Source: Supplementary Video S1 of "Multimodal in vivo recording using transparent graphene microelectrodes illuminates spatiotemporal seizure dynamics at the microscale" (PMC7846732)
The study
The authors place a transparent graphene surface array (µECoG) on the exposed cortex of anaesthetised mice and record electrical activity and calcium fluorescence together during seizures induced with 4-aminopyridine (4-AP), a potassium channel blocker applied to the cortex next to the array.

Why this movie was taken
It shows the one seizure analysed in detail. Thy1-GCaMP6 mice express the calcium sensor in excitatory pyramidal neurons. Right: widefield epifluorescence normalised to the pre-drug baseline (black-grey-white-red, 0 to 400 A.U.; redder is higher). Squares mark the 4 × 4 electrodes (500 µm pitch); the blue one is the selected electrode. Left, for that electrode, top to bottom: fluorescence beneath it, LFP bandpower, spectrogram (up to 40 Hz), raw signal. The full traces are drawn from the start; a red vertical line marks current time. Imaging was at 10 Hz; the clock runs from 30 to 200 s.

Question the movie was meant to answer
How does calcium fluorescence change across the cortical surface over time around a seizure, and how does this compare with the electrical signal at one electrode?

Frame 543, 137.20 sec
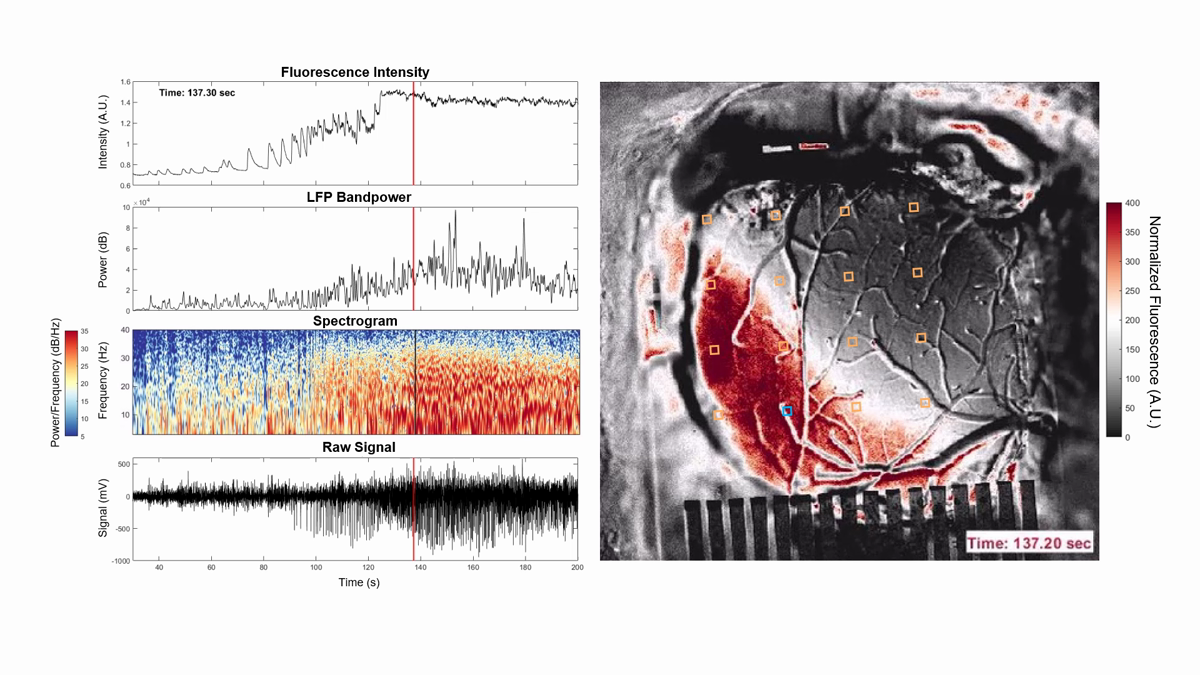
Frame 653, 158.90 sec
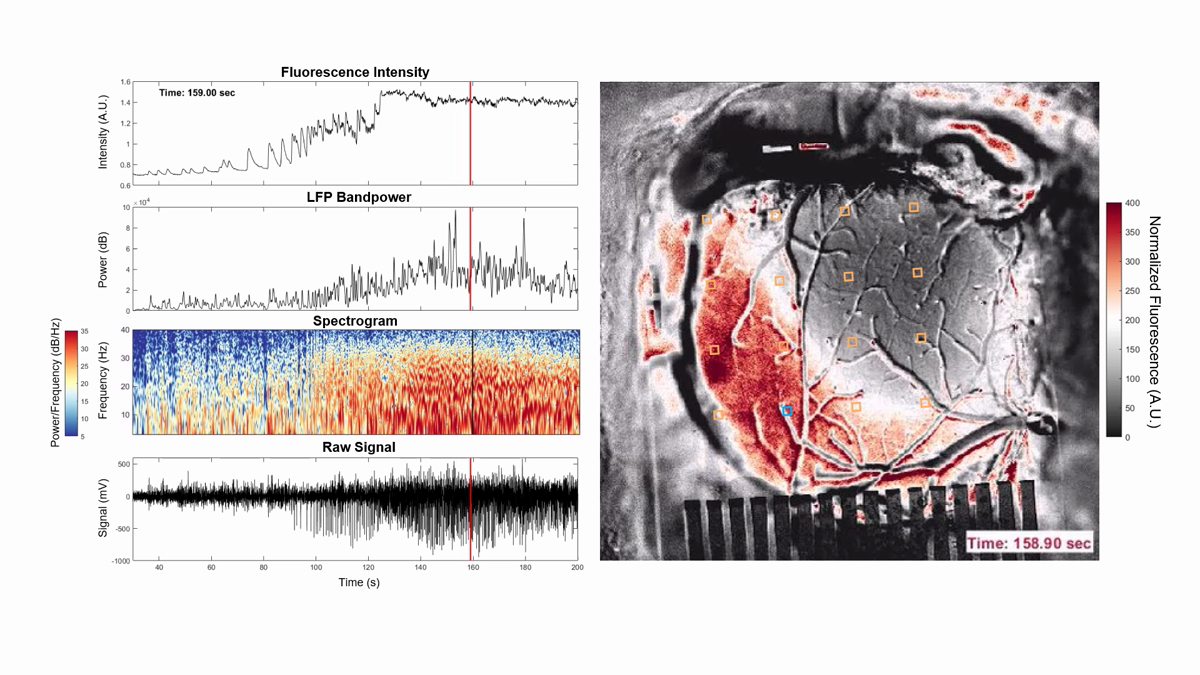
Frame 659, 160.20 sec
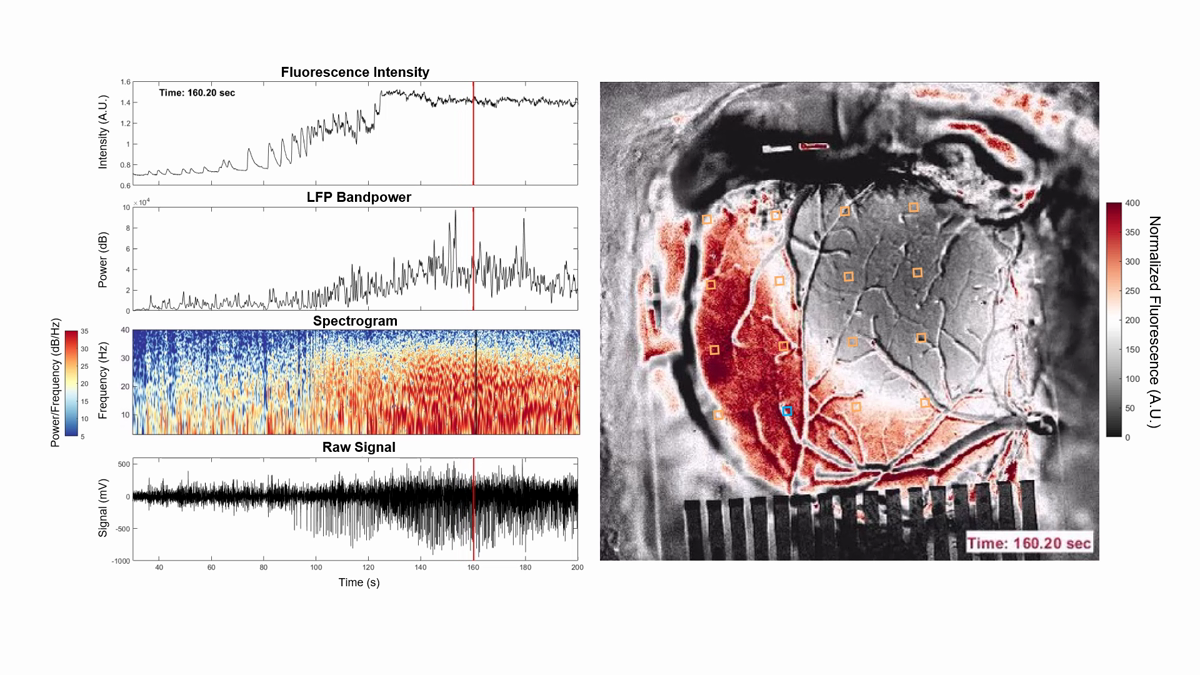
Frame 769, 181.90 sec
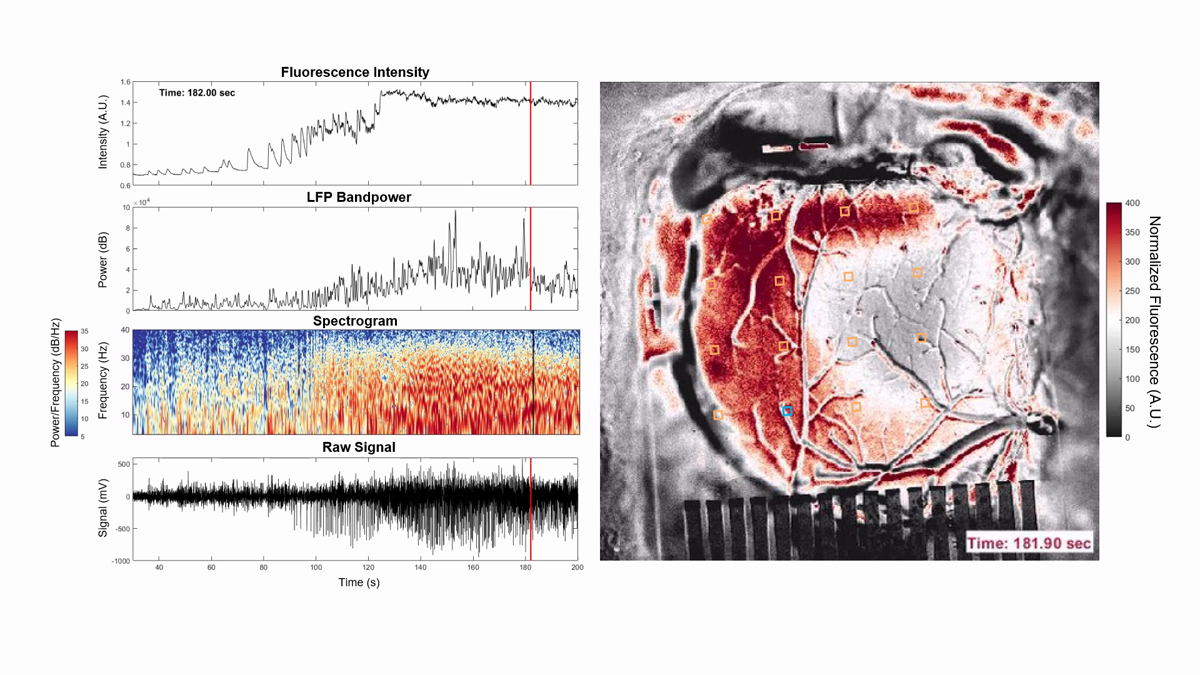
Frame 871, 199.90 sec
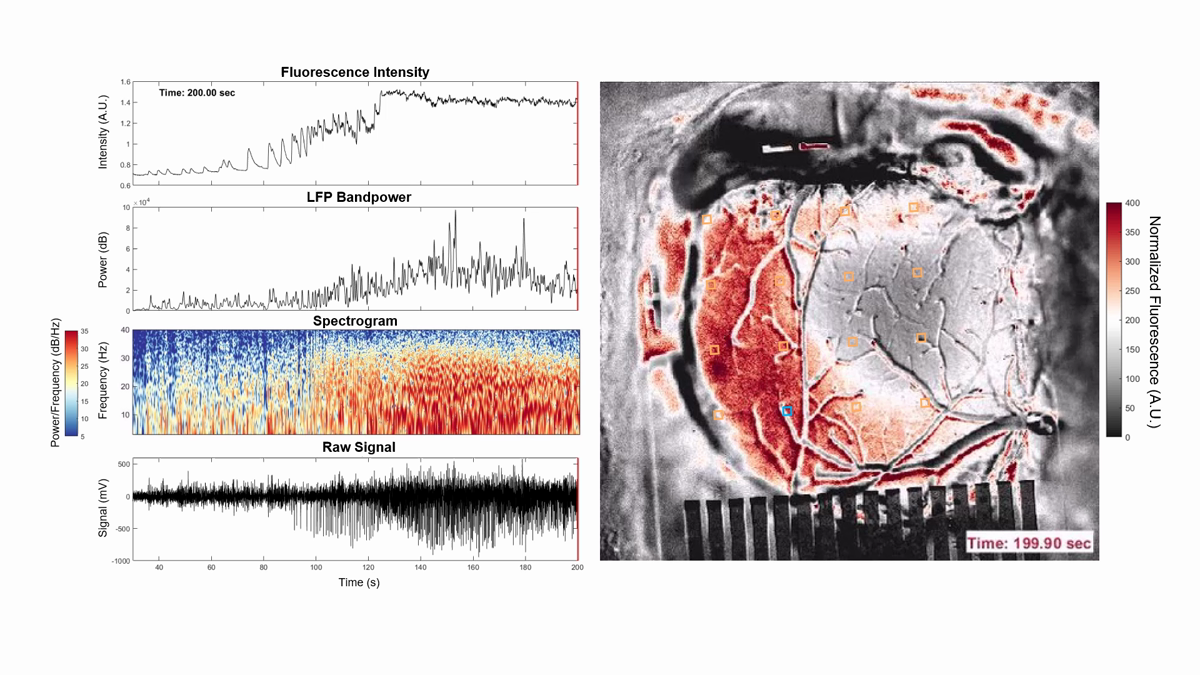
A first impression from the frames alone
A late travelling band of strong calcium in which each place stays strongly active for a similar time. Seen in frames: strong elevation passes the top second-column electrode by 167.7 s, the top third-column electrode by about 171 s and the top fourth-column electrode by about 178 s. It then falls to half in the same order (about 184, 188 and 191 s). The band is at least as intense as the original focus, and the tissue settles above its earlier level. Inference: similar dwell times at each place suggest that recruited cortex ends by a local, time-limited process (calcium-activated potassium currents, failed or returning inhibition, depolarisation block) rather than by a signal from the focus. The estimated speed (0.1–0.18 mm/s) lies at or above the usual range of spreading depolarisation, so a seizure front and a depolarising wave are both possible. The old territory keeps seizing while the newest stops, which a single global stop mechanism does not explain.

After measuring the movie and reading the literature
A slow calcium wave without visible seizure end
In one drug-induced seizure a bright calcium front crept along the upper edge of the exposed mouse cortex and then dimmed about 20 seconds later to a still-raised level, while the published electrical traces show no visible pause, so the movie does not show each patch of tissue ending its own seizure.

The deciding tests cannot be run from this movie: raw unclipped fluorescence, wideband or DC potential under the top row, a blood-volume control and a second seizure. Everything below is one seizure in one animal, and its cause is inferred.

The upper edge does light up late with a moving front. After inverting the colour map, half-rise along the top strip runs from 163.8 s at the left to 171.6 s near the fourth column, and drift is at most 0.15 pixel. By electrode the first two rise together and the next two follow; half-fall is in order at 4 of 4 (183.5, 187.4, 188.6, 191.4 s). Half-height widths are mostly 17.5 to 22 s.

Several measurements go against a wave with equal dwell. At fixed levels the fall is flat or reversed along the path, and time above 250 units shrinks from 29 to 11 s, above 300 from 20 to 3 s. The steepest rise at many sites, flank included, is a shared step near 169.3 s. Tissue below the band, barely activated, has the same 19 s width, and extracortical pixels follow the hump. Up to half the pixels at the third electrode are clipped. Speed is 0.07-0.12 mm/s at fixed levels and 0.14-0.19 at half-rise.

Local termination is not supported. Calcium stays above its earlier level at 4 of 4 top-row electrodes. In Fig. 3b, 16 of 16 electrical rows show no visible gap, though the compressed plot could hide partial suppression.

I favour late recruitment with an overshoot and a raised plateau (50%). Electrical support is thin: only one row of 16 in Fig. 4a clearly gains LFP and high-gamma power then. Spreading depolarisation is a serious rival (20%): published speed overlaps, 4-AP seizures provoke it, and fast calcium fluctuation in the two top-row boxes is 0.9% of level against 2.2-2.7% in the lower right and focus. Yet SD should suppress discharges, and that fast-signal test is limited by frame rate, clipping and a simultaneous dip at the focus. Shared signal or scatter as the main cause gets 17%.

The paper plots the event in Figs 3b, 3c and 4a and describes slow core expansion, without discussing the hump in the text I read. A slow terminal calcium wave is reported after PTZ seizures, and slow offset fronts are considered in a model. What is left is the measured timing of one event of a known kind.

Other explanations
1. Spreading-depolarisation-like wave, partial or superficial (about 20%).
For: focal 4-AP seizures trigger SD at a variable rate (PMC8044138). SD at 5.4-6.3 mm/min (0.09-0.105 mm/s) in rat (PMC13360997) overlaps the fixed-level front, 0.067-0.117 mm/s. Band calcium is bright and mostly tonic.
Against: SD suppresses seizure activity, whereas 16 of 16 rows show no visible gap and one gains power. DC test not possible.

2. Mainly shared signal: scattered fluorescence, haemodynamics or a field-wide state (about 17%; as a contributor, likely).
For: flank and extracortical pixels follow the hump; synchronous 169.3 s step; fixed-level fall not outward; fast signal dips at the focus too.
Against: leading edge still progresses after centre subtraction (r = 0.97), and the band is sharply bounded. Blood volume not tested.

3. Local, time-limited termination, the reader's reading (about 5%).
For: similar half-height widths, half-fall in order at 4 of 4 electrodes.
Against: plateau about 200 A.U.; no visible uECoG gap; fixed-level dwell 29->11 s; barely activated flank has the same width.

4. Drift, focus or compression artefact (about 3%): shifts <=0.15 px; the paper's own traces show the hump.

Remaining about 5%: none of these.

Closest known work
Nearest: PMC7846732 (source, opened): plots this event and reports slow core expansion. Left as new: timing of the rise and fall, and that the fall is to a raised plateau; a description of n = 1, not a mechanism.

Nearest outside (each opened by passages):
- PMC8044138: SD in focal 4-AP seizures in mice. Same: topical 4-AP. Differs: SD extinguishes seizures; here no visible gap.
- PMC13360997: SD and an epileptic focus in rat, 5.4-6.3 mm/min. Same: similar speed to the fixed-level front. Differs: DC recording, KCl trigger, suppression in invaded tissue.
- PMC10809036: two-photon calcium in PTZ seizures; an example front at 421 um/s and terminal spreading wave at 68 um/s. Same: slow calcium wave, speed bracketing this one. Differs: terminal, other model.
- PMC5550430: widefield GCaMP focal seizures; standing wave and slow spread. Differs: median 8.6 s, awake.
- PMC11913739: local 4-AP, cellular recruitment at the wavefront. Differs: cellular scale.
- PMC5852068: a homogeneous field model might be expected to give a slow offset front; asynchronous termination between ictal clusters. Nearest to the reader's reading; human inter-regional scale.

Wenzel 2017 is known only as a citation; not opened.

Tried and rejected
- First colour-bar inversion: wrong pixels, redone.
- Drift and focus: rejected.
- Purely shared brightening: not the whole story, because half-rise and half-fall still progress after centre subtraction; but fixed-level fall does not progress outward.
- Constant dwell as a law: not robust to fixed thresholds, base window (c2 18.2-21.3 s) or flank control.
- Loss of fast signal as proof of depolarisation block: not accepted; aliasing, clipping, and a dip at the focus in the same window.

